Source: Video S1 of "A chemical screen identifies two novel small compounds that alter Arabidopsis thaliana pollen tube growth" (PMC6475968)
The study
The authors screen small compounds on Arabidopsis thaliana pollen germinated in liquid medium, and examine how selected compounds affect pollen tube growth, the cell wall, actin filaments and a tip polarity marker. A pollen tube is a single cell that elongates at its tip; the cylindrical part behind the tip is called the shank.

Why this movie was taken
It is the untreated reference for movies of compound-treated tubes. The pollen expresses pLAT52::lifeact-mEGFP, a live marker that binds actin filaments (green; brighter means more marker signal). Single panel, inverted confocal microscope, after 6 h of growth in culture. One frame about every 3 s (2.915 s in the methods) for 5 min; the file has about 104 distinct frames, many repeated. No clock or scale bar is visible in the two frames supplied.

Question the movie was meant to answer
How is actin arranged in the tip and shank of an untreated pollen tube, and how do this arrangement and the tube itself change, if at all, over 5 min?

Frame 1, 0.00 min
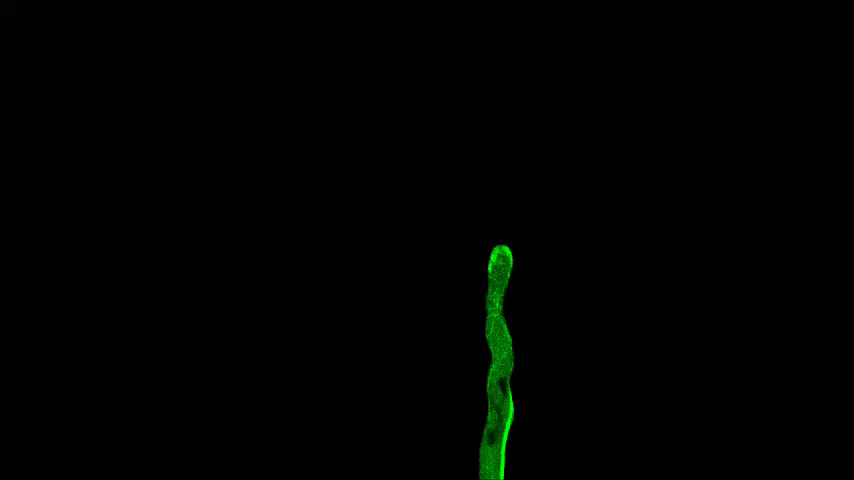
An Arabidopsis pollen tube is a single cell that carries the sperm to the ovule, extending only at its dome. Turgor stretches the soft apical wall while secretory vesicles add membrane and pectin. From other work, long actin cables in the shank act as tracks for myosin-driven streaming, and a dense, fast-turning-over fringe just behind the apex (PMC7744591) helps steer vesicles to the growth site. Lifeact-mEGFP reports where filaments are concentrated, against a haze that probably includes unbound marker. This untreated tube shows what actin and growth look like before any compound disturbs them.

At this moment the cell is polarised: lifeact is concentrated along both flanks of the dome, weaker at the very apex and in the central cytoplasm, as expected of a fringe in optical section. Behind it, the shank carries mostly diffuse signal with faint strands, while one thick bundle hugs one side of the older part; other cables may lie outside the focal plane. Three dark pockets in line along the older shank exclude the marker. They could be vacuoles, or the male germ unit, in which two sperm cells are linked to the vegetative nucleus (PMC7921805). The wavy, unevenly wide shank probably records earlier changes in growth direction and rate. The fringe suggests a growing tip, but one frame cannot show elongation.

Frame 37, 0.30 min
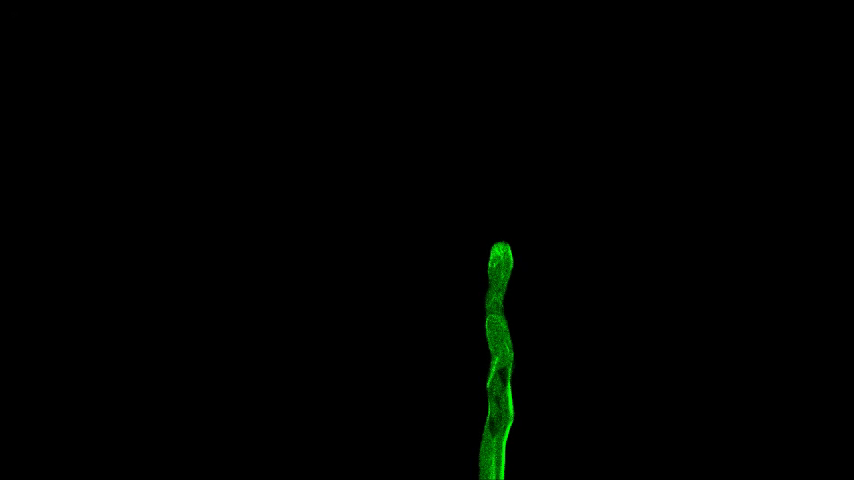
The tube is growing: its dome has moved forward by roughly one-seventh of a tube width in 18 s, while the bends and narrow neck behind it stay put. This is tip extension, not sliding of the whole cell, and it confirms what the fringe suggested. The fringe is being remodelled meanwhile. The thick lifeact patch on one flank falls behind the advancing apex, breaks up and is nearly gone, while finer strands now mesh across the subapical dome; the opposite flank keeps a thinner cortical band. Probably new filaments assemble near the apex as older ones are severed or bundled, so the fringe keeps pace with growth.

In the shank, the thick bundle persists, while an oblique cable and a fainter central one become distinct. An arc lining the shoulder behind the neck sharpens, then fades. Bundling could produce these, but so could a slight focal shift. All three dark pockets move tipward together by nearly half a tube width, over three times the tip's advance, so something inside the cell carries them forward, consistent with transport along actin.

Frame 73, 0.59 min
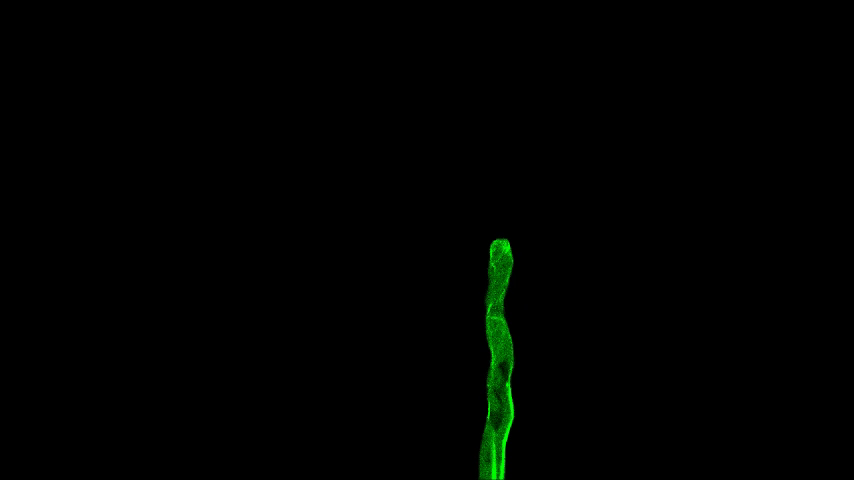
The tube keeps extending at an almost unchanged pace, another one-seventh or so of a tube width in 18 s, while its fringe shifts from one flank to the other. The subapical mesh clears from the tube's centre within about 6 s. Lifeact then gathers at the opposite shoulder, ending as a dense patch there and a thin cortical band on the first flank. Local assembly and disassembly probably drive this. The dome ends flatter, yet no turn is visible, so brief asymmetry need not redirect growth.

In the older shank, the central cable brightens and thickens steadily beside the persistent thick bundle, suggesting bundling or drift into focus. The oblique cable comes and goes, at times lying along the wall, while a new slanting strand appears in the neck and settles toward one side. The dimmed arc at the shoulder sharpens again into a transverse band whose ends run into strands along both walls, forming a loop just behind the neck, perhaps cortical actin following the constriction. The dark pockets continue tipward, supporting transport.

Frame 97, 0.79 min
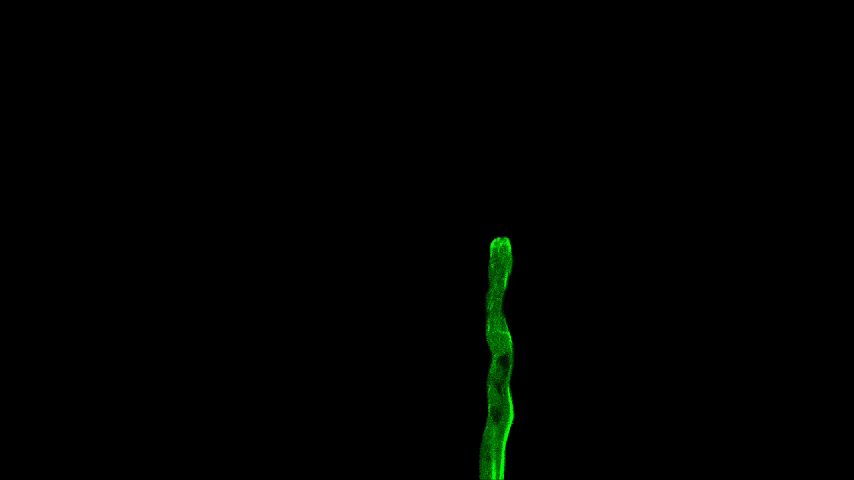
The tube keeps extending at the same pace, about one-tenth of a tube width in 12 s, while its fringe passes from lopsided to two-sided. Lifeact in the one-shoulder patch gives way to a band across the subapex, leaving a dimmer apical cap where secretory vesicles probably gather. The band loosens into a mesh, its centre clears, and lifeact ends similarly strong on both flanks, with strands reaching the apex. Such rapid turnover, probably with repeated assembly near the membrane, fits steady, straight growth: no one fringe shape is required.

In the shank, the transverse arc moves rearward by over half a tube width, tilting and fading on the way, so my suggestion that it follows the constriction looks wrong. It may be a filament carried by rearward streaming, or successive filaments. The neck strand fades, a flank bundle brightens nearer the tip and the central cable dims, whereas the thick side bundle persists. The dark pockets still move tipward together, by roughly a quarter of a tube width, again well ahead of the tip's own advance.

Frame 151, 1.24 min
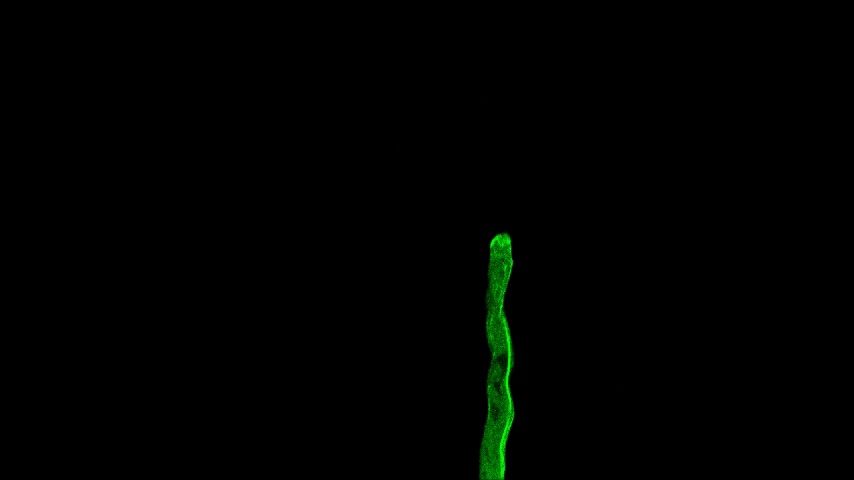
The shank's actin is joining into one long cable, while the tip extends about one-sixth of a tube width in 27 s, slightly slower than before. The transverse arc swings alongside the flank, then a thin lifeact line lengthens rearward past the upper dark pocket. Within about 4 s this line brightens sharply and becomes continuous with the thick bundle. The separate flank bundle nearer the tip then lengthens rearward through the neck until its end lies beside the cable's front. So much signal appearing so fast suggests existing filaments zippering together or a cable moving into focus, rather than assembly alone. The central cable fades meanwhile, and the thick bundle pulls slightly off the wall. The pockets barely advance, so a brighter neighbouring cable does not by itself speed their transport.

The fringe still shifts between shoulders, ending as a strong band along one flank and a mesh across to the other. The dome now slants, its apex nearer the cable-bearing side, possibly the start of a turn.

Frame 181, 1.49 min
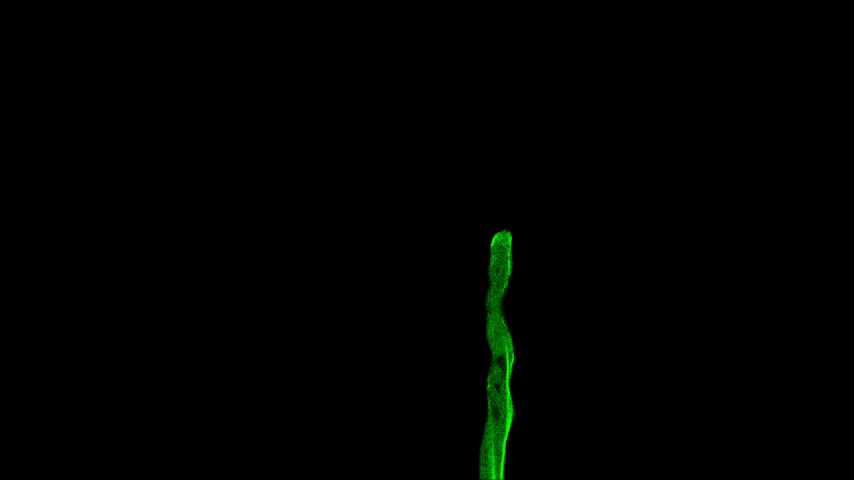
The long cable formed in the last interval does not last: within 15 s the shank's actin is rearranged again, though tip extension continues near its earlier pace, about one-seventh of a tube width. The neck strand first sharpens, then fades, and the thick cable's forward end falls back by more than a tube width, leaving the neck with only diffuse signal. A second strand then appears beside the cable, against the bulging wall, and the two diverge into a fork that stays joined rearward. This could be a bundle splaying apart or a new strand joining it. Severing may have cleared the neck, but a focal shift is a real alternative, since the tube's outline there also softens. In the older shank the central cable, lost in the last interval, returns along the same line, while the dark pockets stay nearly still.

At the tip, the subapical mesh and crossing strands clear, leaving lifeact along both flanks. The dome remains slanted, but the axis has not clearly bent, so a turn is still unproven.

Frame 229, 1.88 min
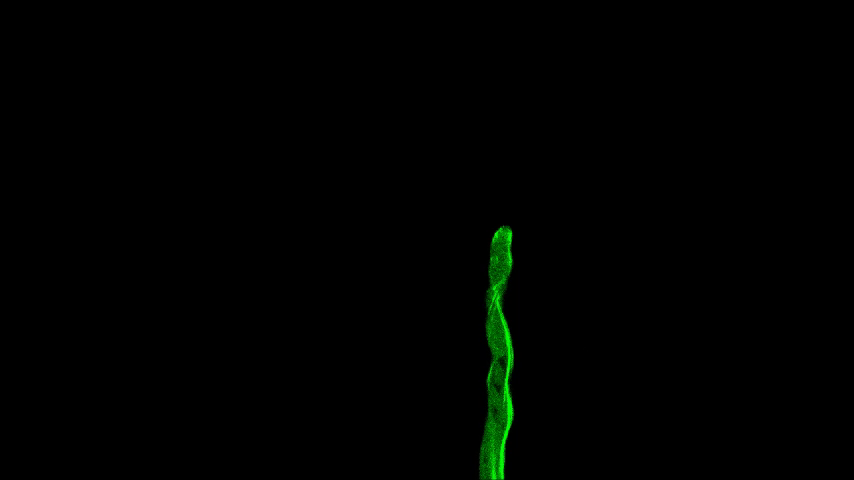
The shank rebuilds a nearly continuous actin route through the neck, while the tip extends almost one-fifth of a tube width in 23 s, close to its earlier pace. The fork closes within about 8 s, as expected if its strands zipper together. A thin lifeact line then follows the shoulder forward, meets strands in the neck, and brightens into a thick cable with branches crossing there. This speed suggests filaments aligning and bundling, but the focal plane also shifts: the thick bundle dims in mid-shank and then returns while the lowest pocket blurs. The cable's return along a similar route weakens my severing explanation for its earlier loss. A strand also brightens along the opposite wall of the older shank, while the upper two pockets hardly advance.

At the tip, lifeact spans the dome, then concentrates on the cable-bearing flank, with patches remaining opposite. The dome's slant deepens, but the axis behind it still shows no clear turn.

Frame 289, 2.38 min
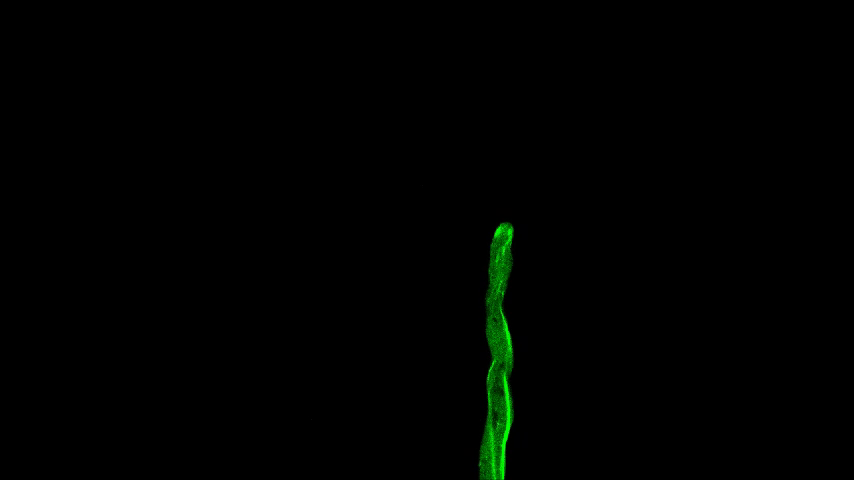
The shank's actin route breaks at two places, while the tip extends about one-sixth of a tube width in 30 s, roughly a quarter slower than before. The crossing in the neck comes apart within about 10 s. A new oblique strand then spans from the forward flank to the opposite wall, but it thins into short streaks. Farther back, the thick cable's fork closes and the cable thickens at the constriction; about 5 s later a gap opens there and widens as the forward segment dims. Severing or sliding apart of overlapping bundles could explain this. The strand on the opposite wall stays sharp, arguing against a general focal shift, though the cable may tilt out of plane locally. That strand lengthens rearward and the central cable brightens again. The three dark pockets reverse for the first time, drifting rearward together by about a fifth of a tube width before pausing; shared flow or a physical link between them would explain this.

The fringe resolves into two flank patches beneath a dimmer apex. The dome, now nearly one-fifth narrower than at the start, rounds and leans beyond the cable-bearing flank, the first modest sign of a turn, although the larger patch lies opposite.

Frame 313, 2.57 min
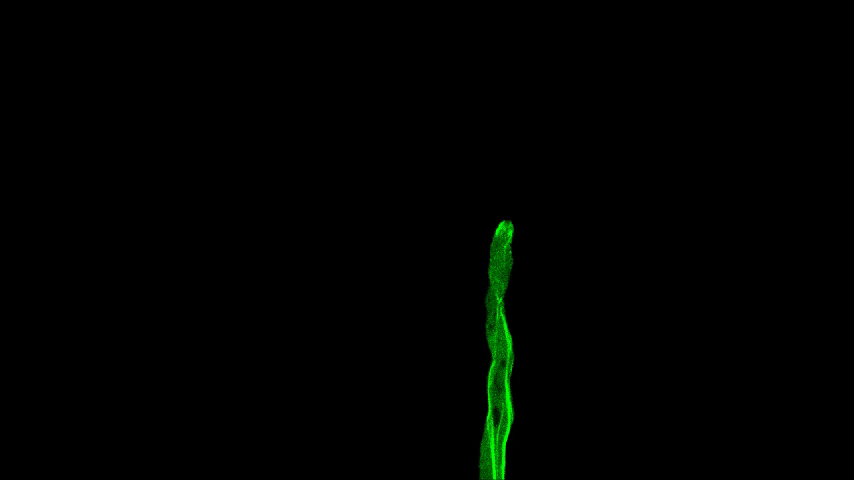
The shank restores its broken actin route, while the tip extends about one-tenth of a tube width in 12 s, back at its earlier pace. A thin lifeact line bridges the gap in the thick cable within about 4 s. The forward segment then hooks into the neck, where strands rearrange into a small crossing with two strands trailing behind. This quick repair along the same path makes severing less likely than I suggested; overlapping bundles sliding, or the cable tilting out of focus and back, fit better.

Beside the lowest pocket, a short fleck gives way to a strand bridging to the thick cable, then to an oblique line running rearward along the pocket's edge. It may be a filament peeling from the cable or swept by streaming. The central cable and opposite-wall strand also brighten, partly perhaps through focus, since the pocket sharpens without advancing.

The fringe briefly fills the subapex, then clears to both flanks. The stronger band still lies opposite the lean, which has not become a definite turn.

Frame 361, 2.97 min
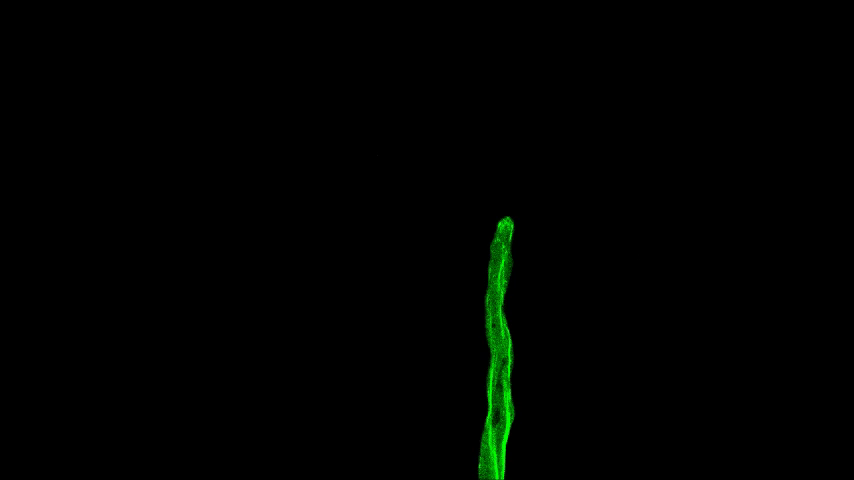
The shank extends its actin track into the forward part of the tube, which had held mostly diffuse signal, while the tip advances almost one-fifth of a tube width in 24 s, its usual pace. The neck crossing dissolves within about 8 s. A short bright strand then appears there and shifts tipward by most of a tube width in 4 s; soon a long cable runs from behind the neck to just over one tube width behind the apex. This could be a bundle carried forward by streaming, then joined by others, though successive filaments or refocusing could look similar.

The thick side cable splits at the bulging wall for about 8 s, then largely rejoins. Its mid-shank segment fades and a thin strand restores it, again favouring loosely overlapping bundles or tilt over severing. The pockets stay put, so new track alone does not move them.

At the tip, lifeact leaves the stronger flank patch for a mesh reaching the apex, with a thin cortical strand trailing on the other flank. The lean persists without a definite turn.

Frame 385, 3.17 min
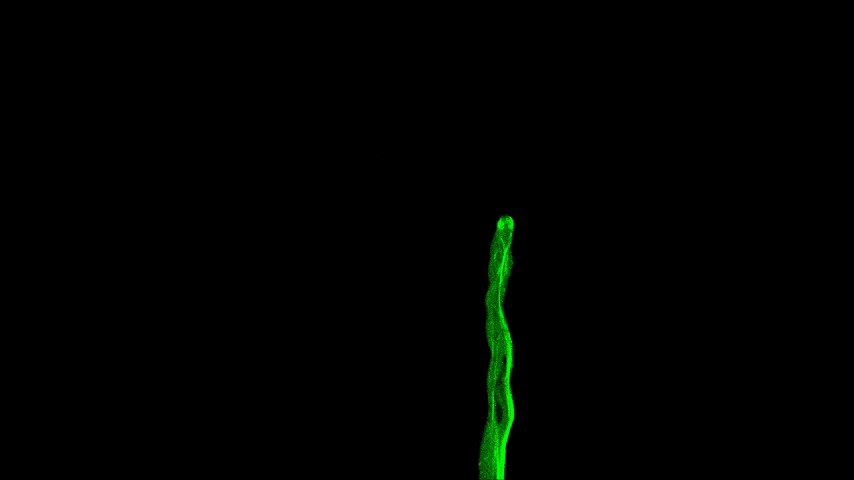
The shank gathers its actin into one dominant track running from the older tube through the neck almost to the fringe, while the tip extends only about one-fifteenth of a tube width in 12 s, apparently slower, though so short a step is hard to time. The neck strand becomes continuous with the thick side cable within about 6 s, and its forward end swings to the cable-bearing flank, meeting the strand trailing from the dome. At the bulging wall, thin strands separate from the cable and then merge into it; farther back, inner strands converge on it sideways. Such lateral convergence favours bundling over new assembly. The opposite-wall strand largely disappears, then partly returns as a thin line, perhaps through focus.

A small dark pocket behind the neck moves rearward by about half a tube width, probably an organelle in the return stream. The larger pockets instead shift slightly tipward, by up to a fifth of a tube width, so opposite movements coexist in the same shank.

The apical mesh becomes a dense subapical band, then splits into two strong flank patches. The dome flattens and loses its lean, so the suspected turn has not developed.

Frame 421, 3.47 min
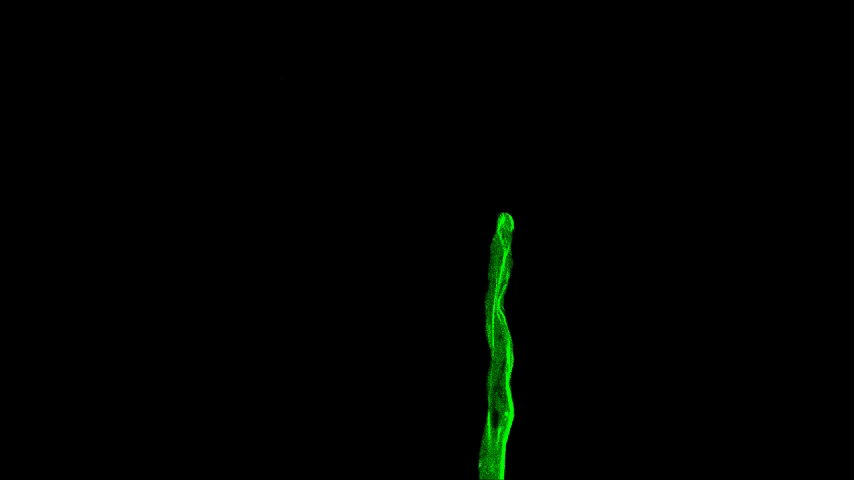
The shank's single track branches, while the tip extends about one-seventh of a tube width in 18 s, near its earlier pace. Through the neck the cable first splays into near-parallel strands. One then sharpens along the opposite wall into a long second route rearward, while the link to the thick side cable thins, so bundles are probably exchanging partners.

Beside the lowest pocket the thick cable splits in two. Its inner strand then appears to lose its rear connection: within about 3 s a bright stub juts across the tube, with a fleck beyond it, then shortens and shifts tipward along the cable. A broken or peeled bundle folding in the stream fits; here severing is more plausible than before, though unproven.

A small dark pocket behind the neck moves rearward again by about half a tube width. The larger pockets first finish their tipward shift, then turn and drift rearward together by about a quarter of a tube width.

The fringe keeps a thin band on the cable-bearing flank. On the other flank, the shank track's forward end bends across the tube toward the dome's base, and the flank patch lengthens rearward to meet it, so track and fringe join.

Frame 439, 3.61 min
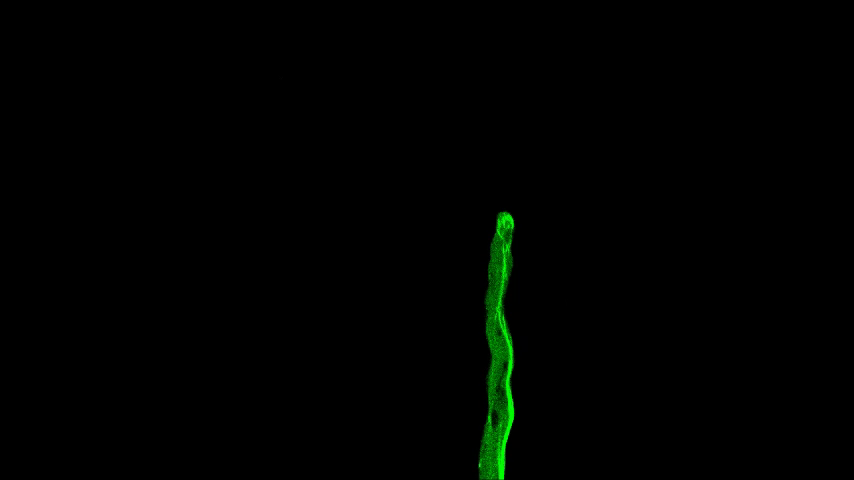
The shank gives up its second actin route and gathers again into one side cable, while the tip advances only about one-thirtieth to one-twentieth of a tube width in 9 s, apparently slower, though the interval is too short to time well. The strand along the opposite wall dims within 3 s and is gone within 6, while two neck strands converge on the thick cable. That link fades briefly, then returns as a slender continuous track. The new route was therefore a transient bundle, though refocusing may contribute, since the lowest pocket's edge sharpens.

Farther back, the stub beside the lowest pocket vanishes as the split cable closes into one thick band. Rejoining now looks at least as likely as severing. The larger pockets stay nearly still.

At the tip, the oblique strand meets the forward cable in a brief junction, then retracts or loses its rear end, and the cable's front frays. Lifeact moves from the opposite flank into a subapical mesh, then curves into an arch around a dimmer core, strongest on the cable-bearing side, without redirecting growth.

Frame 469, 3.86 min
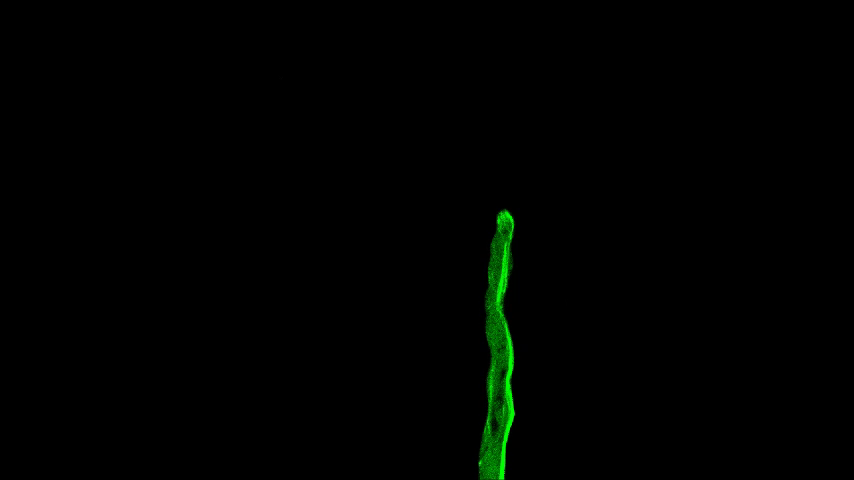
The shank's side track comes apart at the neck and is rebuilt, while the tip extends only about one-twelfth of a tube width in 15 s; taken with the interval before, growth has slowed by roughly a third from its early pace. The forward cable's rear end separates from the thick side cable and swings toward the opposite wall. It then forks and, within the last 3 s, becomes a thick, straight band meeting a thin strand from the side cable. Bundling fits the closing fork, but so abrupt a gain probably includes refocusing. The opposite-wall strand returns in the older shank, so its loss may have been partly focal too.

The small dark pocket moves rearward by over half a tube width. The larger pockets now follow together by nearly a third, while a fleck on the wall does not, so the cell's contents are moving, not the tube.

At the dome's base, the oblique strand detaches from the flank, shortens to a drifting fleck and vanishes, plausibly by severing. The arch fills into a mesh, then clears to both flanks, with a cortical band trailing rearward alongside the forward cable.

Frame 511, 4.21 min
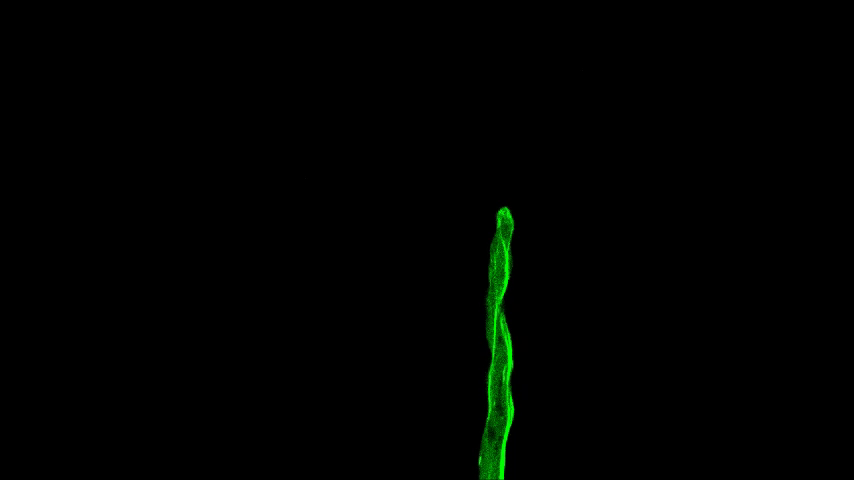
The shank switches which rear track its forward cable joins, while the tip extends about one-seventh of a tube width in 21 s, near its usual pace. The cable's link to the thick side cable fades within about 6 s, and strands then gather in the neck. Over the last 6 s, lifeact lengthens into a continuous track along the opposite wall, while the side cable's forward end splays and stops short of the neck. The side cable stays sharp farther back, so this is probably partner exchange between bundles, not just refocusing. The route's return suggests a recurring corridor.

The forward cable zips, bows toward the flank, splits into a loop and closes within about 3 s. Its front ends as a fork reaching both flanks of the dome, linking track to fringe.

The small pocket, if the same one, now moves tipward by about half a width as the lowest drifts rearward, so flow differs locally. The fringe briefly fills, then clears to a patch opposite and an apical mesh.

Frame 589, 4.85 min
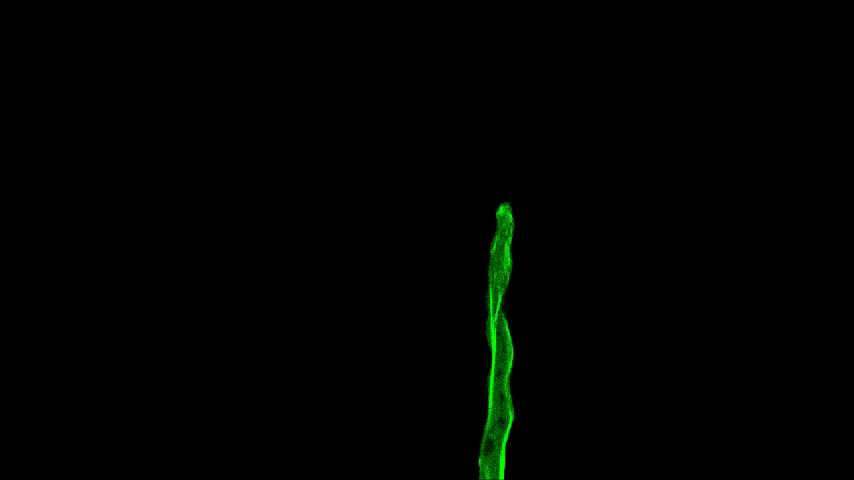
The shank hands its main actin route to the track along the opposite wall, while the tip extends just under one-fifth of its initial width in 38 s, about a third slower than in the first two minutes. The forward cable breaks from this track in the neck within about 6 s and shrinks to a flank segment. Strands from the opposite-wall track then gather in the neck and reach forward, forming a long cable by 32 s; its front fades by the end, leaving a fork in the neck. That track thickens throughout, while the side cable dims only in its forward half, so partner exchange fits better than general refocusing, though tilt may contribute.

The two lower pockets drift rearward together by just over half a tube width while the wall fleck stays put. Their drift is no faster than in the preceding interval, so the new main track does not speed it.

At the tip, the fork to the dome's flanks dissolves. Lifeact fills the apex, then concentrates on the shoulder opposite the side cable as the dome slants again. Growth evidently needs no fixed actin layout.

